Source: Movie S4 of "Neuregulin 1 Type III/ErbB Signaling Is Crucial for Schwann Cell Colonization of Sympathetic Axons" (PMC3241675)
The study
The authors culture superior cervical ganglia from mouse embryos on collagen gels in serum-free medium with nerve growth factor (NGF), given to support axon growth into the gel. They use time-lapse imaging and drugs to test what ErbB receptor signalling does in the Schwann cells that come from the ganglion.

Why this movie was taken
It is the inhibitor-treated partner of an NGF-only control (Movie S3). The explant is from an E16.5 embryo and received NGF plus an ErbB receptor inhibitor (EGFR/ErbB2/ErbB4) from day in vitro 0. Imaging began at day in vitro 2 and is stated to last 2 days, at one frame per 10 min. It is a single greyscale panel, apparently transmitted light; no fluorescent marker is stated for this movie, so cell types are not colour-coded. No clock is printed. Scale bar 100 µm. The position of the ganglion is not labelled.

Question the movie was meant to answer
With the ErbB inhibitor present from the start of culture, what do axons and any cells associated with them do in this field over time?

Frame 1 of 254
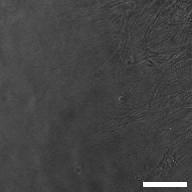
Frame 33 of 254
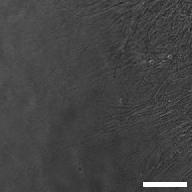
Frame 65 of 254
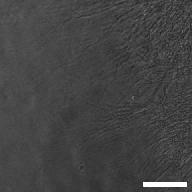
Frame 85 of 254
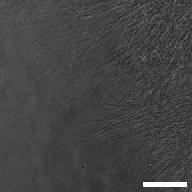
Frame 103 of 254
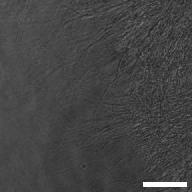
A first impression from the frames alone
Two compact bodies run back toward the fibre-dense side in bursts at similar speed as the axon front reaches them. The frames show a rounded body on the upper bundle moving back about 75-80 µm, mostly in two steps of about 40 µm per 70 min, then nearly stopping. Hours later a second body beside the central fascicles creeps back, pauses, then jumps about 40 µm between frames 65 and 73, which is again about 30 µm/h. Both travel roughly along the local fibres, opposite to axon growth, and neither visibly spreads. The outlying body, still ahead of the fibres, shows no such burst. By inference, contact with axons may trigger the transport: growing axons could haul attached bodies rearward, a tense bundle could recoil, or ErbB-deprived cells could crawl back along axons. Backward movement would be a different glial outcome from simple absence.

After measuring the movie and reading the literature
Small bodies slide back among advancing nerve fibres
In one nerve-ganglion culture given an ErbB blocker, seven small bodies at the edge of the growing fibres moved back toward the fibre-dense side, six of them without a seen reversal during their run, while most of the measurable texture around the two best-followed ones stayed put; what moved them, and whether they were dead or living cells, could not be tested.

What cannot be shown comes first. No file here can tell whether these bodies are dead, glial or attached to axons, and the matched control has too few such bodies to test the drug. The idea that first contact with fibres starts the movement fails for the first body, which already had fibres around it.

What is seen: in frames 1-90 of this one explant, seven of seven compact moving bodies go net toward the fibre-dense side, opposite to axon growth. The two reported by the first reader are real. The ring-shaped body, followed as one object in each frame, ran 77 µm at 36 µm/h and then nearly stopped. Its run is almost continuous; the two steps were a sampling effect. The second rested, crept 21 µm, paused, then ran 45 µm at 30 µm/h. A speck and two cluster fragments also went rearward. A seventh body, found in the re-check, moved about 21 µm in an hour, and about 47 µm if a later spot is the same object. The remaining one, on the upper bundle, reverses and then dims, so its net distance is uncertain. A body ahead of the fibres only drifts, at about 1 µm/h.

Several measurements cut the other way. The first body may drift outward by about 12 µm after its run. Some texture patches beside the second one matched poorly while it crept, and the matcher missed the outlying body in one of two checks. No rearward runner is clear in frames 111-253, although fibres keep advancing. Still, most patches beside the two main bodies shift 0-1 pixel while they move up to 37, so stage drift and bulk recoil are poor explanations of the runs.

Passive hauling by growing axons is the leading guess because a speck and whole rounded bodies share a direction, and growth-cone traction is known. The paper's TUNEL increase makes debris plausible. Crawling by living cells is a serious rival.

Kymographs of the Movie S5 control clearly find outward runners; delayed-inhibitor S7 shows no common direction. Neither shows this stream, but both begin a day later.

The source text and all five figures do not report the movement. Its Discussion does propose backward movement of Schwann cells, citing zebrafish. What is left as new is modest: tracks of seven unidentified bodies moving rearward in one inhibitor-treated field.

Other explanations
(1) Living cells crawling back (Schwann precursors, fibroblasts, macrophages), about 30%. For: cell-like speed, stop-and-go in C, reversal in B, cells in S5 travel along fibres, and the source Discussion proposes backward movement of viable Schwann cells. Against: rounded, no visible extension, a speck and cluster fragments also go. (2) Recoil of a tense fibre or one taut unresolved axon, about 12%. For: abrupt start and stop in C; local texture poorly matched at C frames 41-45. Against: A runs for over 2 h and most patches are still. (3) Gel contraction toward the explant, about 5% for the runs, likely for O's roughly 1 µm/h drift. Against for runs: onsets differ by hours and speeds by tenfold or more in one field. (4) Focus changes, several objects or stage drift, about 8%: could affect B after frame 58 and G after frame 87; against for A and C: frame-by-frame continuity, unbroken kymographs.

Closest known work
Nearest that I opened: PMC3241675 (the source). Same: same movie; suggests backward glial movement under reduced ErbB signalling. Different: no body in S4 is reported, and backward movement is speculation or cited from zebrafish. Left as new: tracks of seven unidentified bodies going rearward in one explant. The cited zebrafish paper (reference 13) was not opened; known only through a check. PMC4624864 (opened, keyword passages): growth-cone traction from contractility and actin retrograde flow on a substrate; no cells or debris carried. PMC3445819 (opened, keywords only): same SCG assay, no match for backward, retrograde or direction. Abstract only: PMC5561127, PMC3522601. PMC3544780, the authors' commentary, could not be opened.

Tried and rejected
A short-radius tracker lost A after about frame 9 and C near frame 68; replaced by tracks guided by hand-read anchors and checked with anchor-free kymographs. Two steps for A: rejected. Automatic front position was dominated by left-field background; no axon speed claimed. Ring shrinkage not claimed, size unreliable among fibres. Speck tracking failed once, redone. An automatic peak finder for G picked fibre texture; G rests on frames and kymograph, with its end at frame 90 uncertain. Contact contrast for G included the scale bar and is discarded. My earlier count of six and 40 µm net for B were corrected here. A drug effect is not claimed.

